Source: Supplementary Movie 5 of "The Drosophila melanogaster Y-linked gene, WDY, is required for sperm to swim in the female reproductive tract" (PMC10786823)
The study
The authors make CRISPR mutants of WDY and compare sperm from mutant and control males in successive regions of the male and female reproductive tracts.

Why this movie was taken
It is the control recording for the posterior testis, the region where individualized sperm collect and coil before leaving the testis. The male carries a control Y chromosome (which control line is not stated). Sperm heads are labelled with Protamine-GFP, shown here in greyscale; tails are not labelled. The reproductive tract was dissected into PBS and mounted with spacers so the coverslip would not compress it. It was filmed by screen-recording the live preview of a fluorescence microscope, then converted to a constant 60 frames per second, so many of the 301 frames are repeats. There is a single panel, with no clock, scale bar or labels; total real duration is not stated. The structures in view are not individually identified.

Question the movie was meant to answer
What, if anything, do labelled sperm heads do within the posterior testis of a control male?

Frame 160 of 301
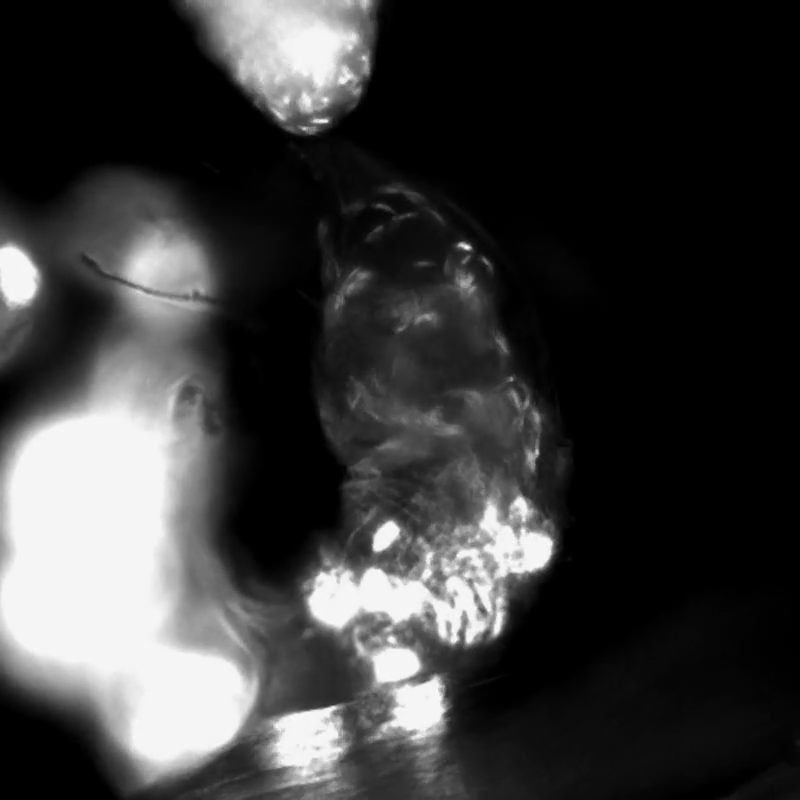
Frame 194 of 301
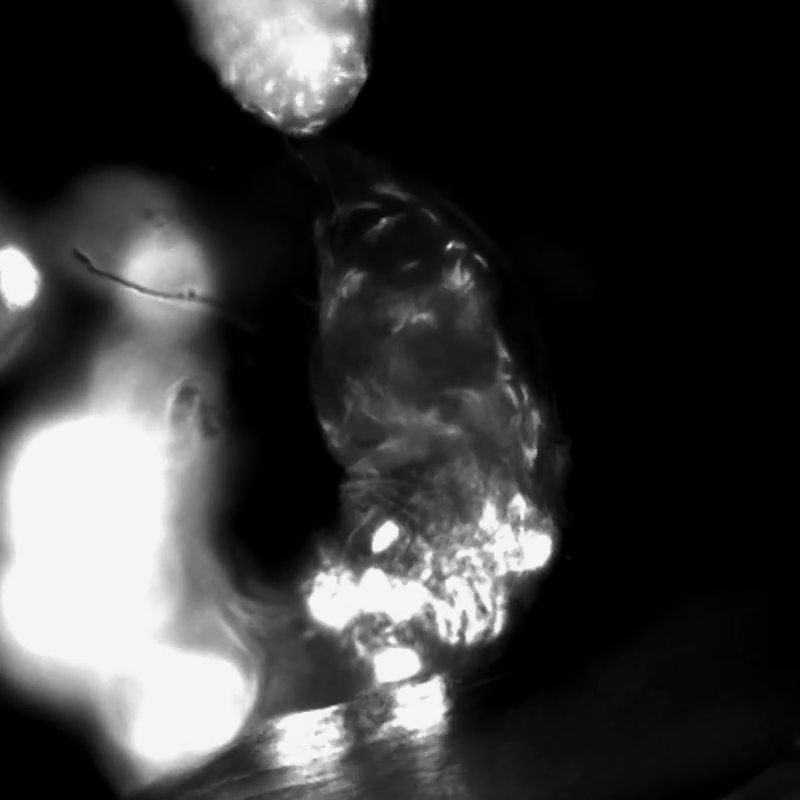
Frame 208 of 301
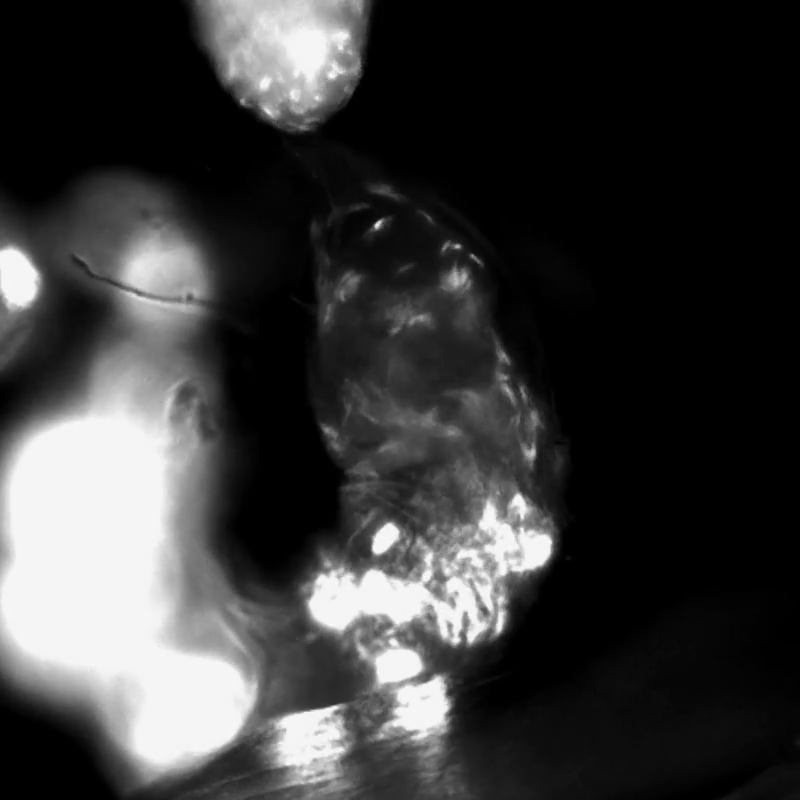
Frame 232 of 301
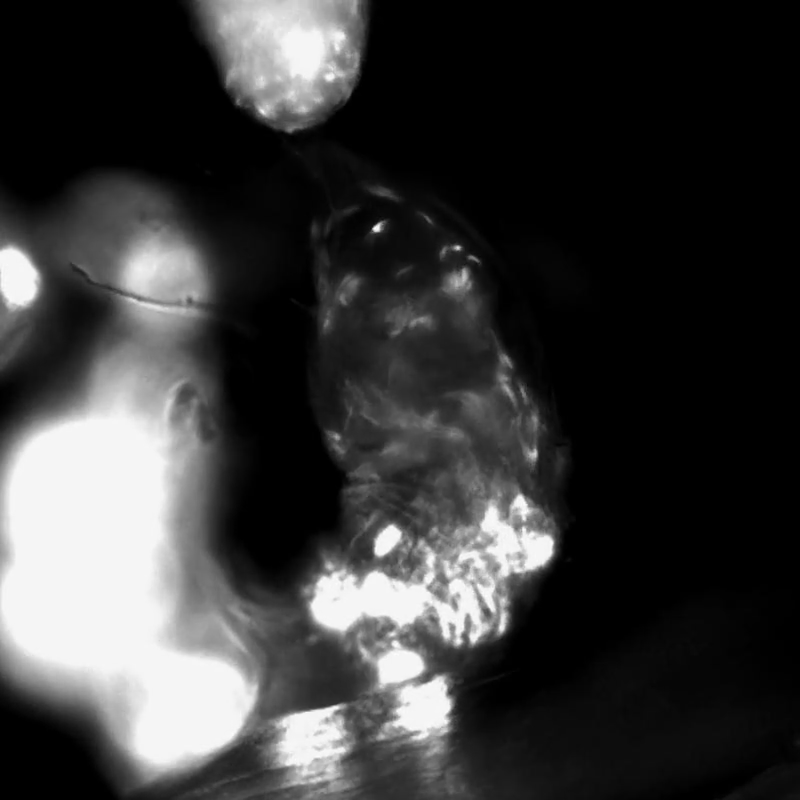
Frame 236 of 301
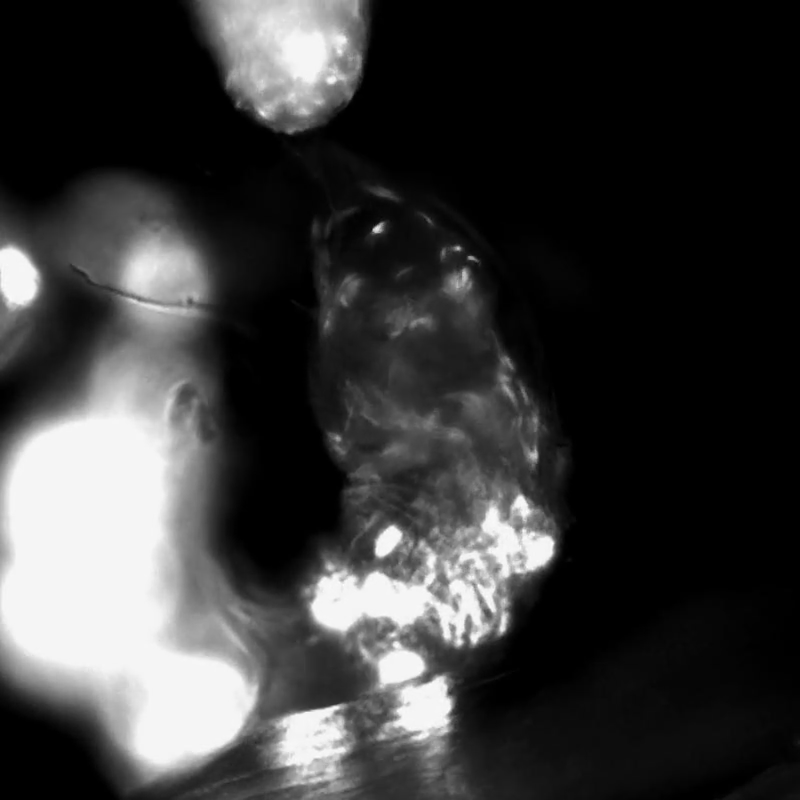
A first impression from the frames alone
One head glides along the apical wall for more than its own length and follows the wall's curve. Seen: after turning to nearly level, the head moves along the wall toward the inner margin and tilts with the wall, while the interior texture shifts much less. It then shortens and settles on the inner margin. It does not enter the neck. Inference: a wall-guided path suggests a tail pulling or pushing along the epithelium, or a head carried by a slow turn of the coiled tail mass. This is the clearest translocation in the movie, and whether the head leads or trails is unknown.

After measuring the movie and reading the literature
Sperm head slides along posterior testis wall
In one dissected control fruit-fly testis, one labelled sperm head slides a little under one head length along the inner edge of the sac, behind another bright streak on the same path, an example of the slow swimming in the testis that the paper already reports.

The claim was that one sperm head in a control posterior testis glides more than its own length along the sac's apical wall. One head in this one movie does move, but in the stretch where its identity is secure the tissue-corrected travel is just under one length, and the reported ending mixes two objects. The tests that would settle the cause (labelled tails, depth, a second control movie) cannot be run on these files.

After repeats are removed, 70 distinct images remain. The head can be followed image by image to about frame 237, with length 22-29 px during the glide, so it is not a succession of heads coming into focus. From frame 159 to 237 its trailing edge advances 35 px and its axis turns about 36 degrees. A membrane at the neck shifts about 11 px the same way, leaving 23.5 px, or 0.9 of a head length. A later figure of about 40 px comes after the head has merged with another streak and is not secure.

That streak lay ahead on the same path from frame 155 and merges with the head in projection at frames 243-250. The short bright object left on the inner margin is mainly this leader. Neighbours give a mixed picture: some drift the same way for part of the interval, one reverses, and one had moved the opposite way.

The glide was found in 0 of 3 other movies measured. The same tracker gives a 90th percentile residual of 10.4 px here, 3.2 in mutant posterior testis, and 5.0 and 2.0 in control and mutant seminal vesicle. The value here is inflated by the sac's own deformation, and none of these movies is a second control testis, so this is no genotype comparison. In the ejaculatory duct heads rearrange freely by eye.

Sperm-driven sliding at the edge of the sperm mass, plus tissue motion, is the simplest reading. A turn of the coiled tails carrying several heads is a serious rival. Propulsion, wall guidance and which end leads are untested; tail-first swimming in the female tract cannot be carried over.

The source paper already says that heads swim slowly in the posterior testis of most control samples, citing this movie, and plots short tracks, many along the curved edge. What it does not describe, in what I read, is this head's path and the streak ahead of it. With one pair, those are details of a reported phenomenon.

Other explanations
1) Turning of the coiled tail mass carrying several heads, about 28%. For: the other meeting head, top band and leading streak share H1's direction for part of f173-231. A head moving the opposite way (f112-173) fits either a turning coil seen at two depths or independent swimming. Against: amounts differ and the far-right head reverses. Not separable here. 2) Sac contraction or drift as sole cause, about 9%. For: membrane shifts 11 px; the whole apex moves. Against: too small, and it reverses after f237. 3) Different heads coming into focus in turn, about 3% for f159-237; substantially true of the reported ending (f243-256), where a second streak takes over. 4) Repeated or spliced frames: rejected; repeats only hold the picture.

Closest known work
Nearest: PMC10786823 (opened), the source, reporting slow head swimming in control posterior testis from this movie; what is left over is only this head's path and the tandem streak, n = 1 pair. PMC3098850 (opened, passages): dual-labelled Drosophila sperm swim tail-first in the FEMALE tract, all but 2 of 222 heads trailing; direction cannot be told here. PMC8689351 (opened, passages): ex vivo testis imaging in PBS, notes 'inherent extensive cyst movement at the testicular base'; supports a tissue or cyst contribution. PMC12059139 (opened, keyword passages): dTSSK2 mutant sperm held up in testis; no head tracks in those passages. PMC8225031 (abstract only): mammalian sperm tend to swim along walls. PMC9915733 is the source's preprint (listed in search, not opened).

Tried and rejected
Rigid phase correlation: regions move differently, so no single correction works. Tracking of the left-wall head failed (NaN). First cross-movie optical-flow script returned nothing; replaced by patch tracking. The area of the one WDY point above 15 px showed no clear gliding head by eye. H1 centroids after f243 and the membrane position after about f281 (it jumps) were not used. No speed in micrometres: no scale bar, uncertain preview timing. Not run: wall-tangent test, tail or depth information.

